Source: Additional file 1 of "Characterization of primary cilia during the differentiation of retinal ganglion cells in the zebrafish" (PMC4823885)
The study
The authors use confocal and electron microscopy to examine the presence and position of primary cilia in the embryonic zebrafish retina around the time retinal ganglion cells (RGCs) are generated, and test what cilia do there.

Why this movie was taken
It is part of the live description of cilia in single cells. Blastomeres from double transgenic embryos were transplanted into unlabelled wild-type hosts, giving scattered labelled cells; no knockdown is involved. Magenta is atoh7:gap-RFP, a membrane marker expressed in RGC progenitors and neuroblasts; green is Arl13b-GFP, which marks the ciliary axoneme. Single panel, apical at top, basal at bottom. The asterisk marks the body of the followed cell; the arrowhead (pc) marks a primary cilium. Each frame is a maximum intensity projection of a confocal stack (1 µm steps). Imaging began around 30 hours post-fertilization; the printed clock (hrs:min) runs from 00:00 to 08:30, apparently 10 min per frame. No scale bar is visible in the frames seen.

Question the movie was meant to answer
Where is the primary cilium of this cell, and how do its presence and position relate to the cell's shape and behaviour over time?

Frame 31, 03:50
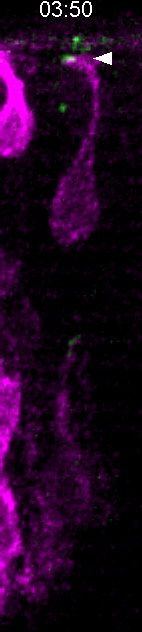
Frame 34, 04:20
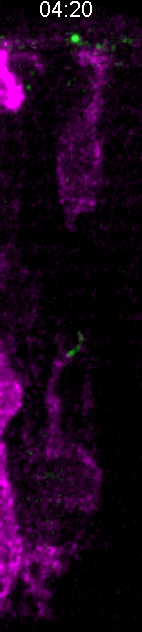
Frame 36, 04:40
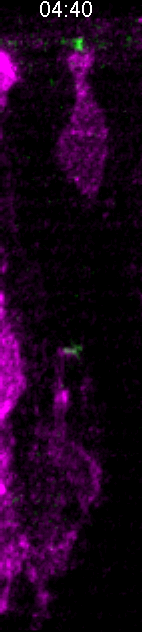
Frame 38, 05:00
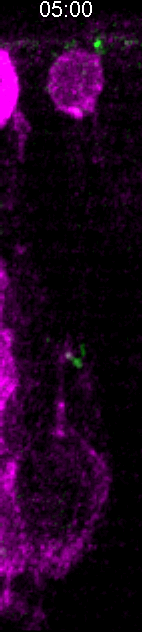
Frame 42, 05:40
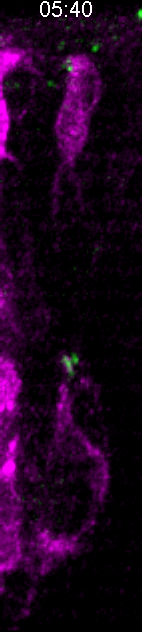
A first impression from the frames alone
Arl13b-GFP leaves the apical membrane about an hour before rounding and before the fast ascent. Seen: signal lies on the hooked apical membrane at 03:50 and is absent there at 04:00. The soma climbs between 04:00 and 04:10, runs fast from 04:30, and is round by 05:00-05:10. The authors' arrowhead is also absent from 04:00. Known: cilia are normally dismantled before mitosis, and a rapid G2 ascent precedes division. Inference: ciliary loss may come before, and perhaps permit, the committed ascent, for example by freeing the centrosome or changing actomyosin at the endfoot. The background does not give this order. Tilting or leaving the volume would look the same, and this is one cell.

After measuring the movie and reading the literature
Dividing retinal cell loses its cilium before rounding
In one zebrafish retinal progenitor the visible signal of the primary cilium disappears about an hour before the cell rounds up to divide, which the source paper already reports and draws; whether this loss helps the cell climb is untested.

A retinal progenitor carries its primary cilium at the apical surface while its cell body wanders below; before division the body travels up and rounds. The first reader saw the ciliary marker leave the apical ending about an hour before rounding and before the fast ascent, and suggested that the loss might permit the ascent. The causal part cannot be tested here: there is 1 dividing cell in 1 movie, with no cell-cycle or centriole marker, no z-stack and no manipulation. The four other movies sampled show none.

The loss itself is seen. Green over the apical membrane peaks at 117-245 in 16 of 16 frames from 01:20 to 03:50 and at 21-37 in the next five, near control membrane. A neighbouring spot stays bright, and whole-frame green is flat once the arrowhead is masked. Some measurements complicate this. 04:50 reads 90. Signal on the ending is also weak at 07:10-07:30 without rounding, and green over the daughters from 05:20 is not marked as a cilium by the authors until 08:20. Spots about 2 um above the ending leave a tilted cilium possible, but they were there before the loss and cilia of this age average 1.3 um.

The stated order needs narrowing. The soma rose 57 px in the 40 minutes before loss, about 30% of its climb, and an earlier climb at 02:00-02:40 reversed with the cilium present. Only the fastest run, from 04:30, follows the loss. Zebrafish retinal nuclei switch from wandering to persistent apical movement about 30 minutes before metaphase, so this cell is ordinary. Ciliary dismantling in G2, then the usual run, is the simplest account; it is inferred.

The paper already reports it. The text says dividing cells lose cilia just before mitosis and cites this movie; the Fig. 3 legend gives t = 4.00 h; Additional file 14 shows it; Fig. 12 and Additional file 23 draw a G2-M cell with no cilium while its body is still low. Fig. 4 adds that cilia also disappear in some neuroblasts before apical detachment, so loss is not tied to ascent alone. A review describes late-G2 resorption as general. What remains is one measured delay of 30-40 minutes in one cell, and an untested idea. I score it low.

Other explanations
1. Cilium persists but tilts apically or merges with other spots; about 10%. For: spots 14-18 px (about 1.7-2.3 um) apical to the ending at 04:00-04:20 and just above the cell at 04:40-04:50. Against: similar spots were there at 03:40-03:50 together with the membrane signal; measured 35 hpf apical cilia are about 1.3 um long, so a tilted one should sit closer. The projection cannot settle it.
2. Shedding or internalisation of a fragment; about 10%, compatible with the main explanation. For: one-step loss and a spot at (-10,+12) px at 04:00, weaker at 04:10. Against: similar spots drift beneath the surface from 02:40 on, before loss.
3. Leaving the volume, bleaching or display change; under 5%. Stacks are about 60 um thick, the ending stays visible and a neighbouring spot stays bright.
4. Loss causes or permits the ascent; about 5%, untested. For: fastest run follows. Against: 57 px of ascent before loss, and an earlier reversible climb with cilium present; zebrafish retinal nuclei make stochastic moves anyway.

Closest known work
Nearest is PMC4823885 (passages and figures opened; source paper): same cell, same loss time, same order drawn. Left over: the measured 30-40 min delay from loss to the fast run in one cell, and the permissive idea, which is untested. PMC2791877 (passages opened): same tissue, rapid apical run about 30 min before metaphase, none seen when MyosinII was inhibited, still present in centrin2 morphants; no cilium marker in the passages read. PMC9496791 (review, passages opened): cilia generally resorbed in late G2, with a remnant internalised in mouse radial glia. PMC7252506 (passages opened): Arl13b live imaging in chick, differentiating neurons. PMC6699714 (passages opened): whole-cilium shedding in mammalian cells. Source ref 48 (Spear and colleagues, chick, mid-G2 loss): known only through the source paper, not opened.

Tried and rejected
Raw whole-frame green seemed to drop from 1.40 to 0.89 at 04:00; this was the removed white arrowhead, and masked values are 1.18 and 1.13. A loose soma mask merged soma, process and apical band and was discarded; the stricter mask of a check clips soma bottoms before 01:50. I first used green returning at 05:20-05:40 as return of the cilium; the authors do not mark it, so I keep it only as proof that the channel works. Open-literature searches found no paper aligning ciliary loss with onset of apical nuclear migration.

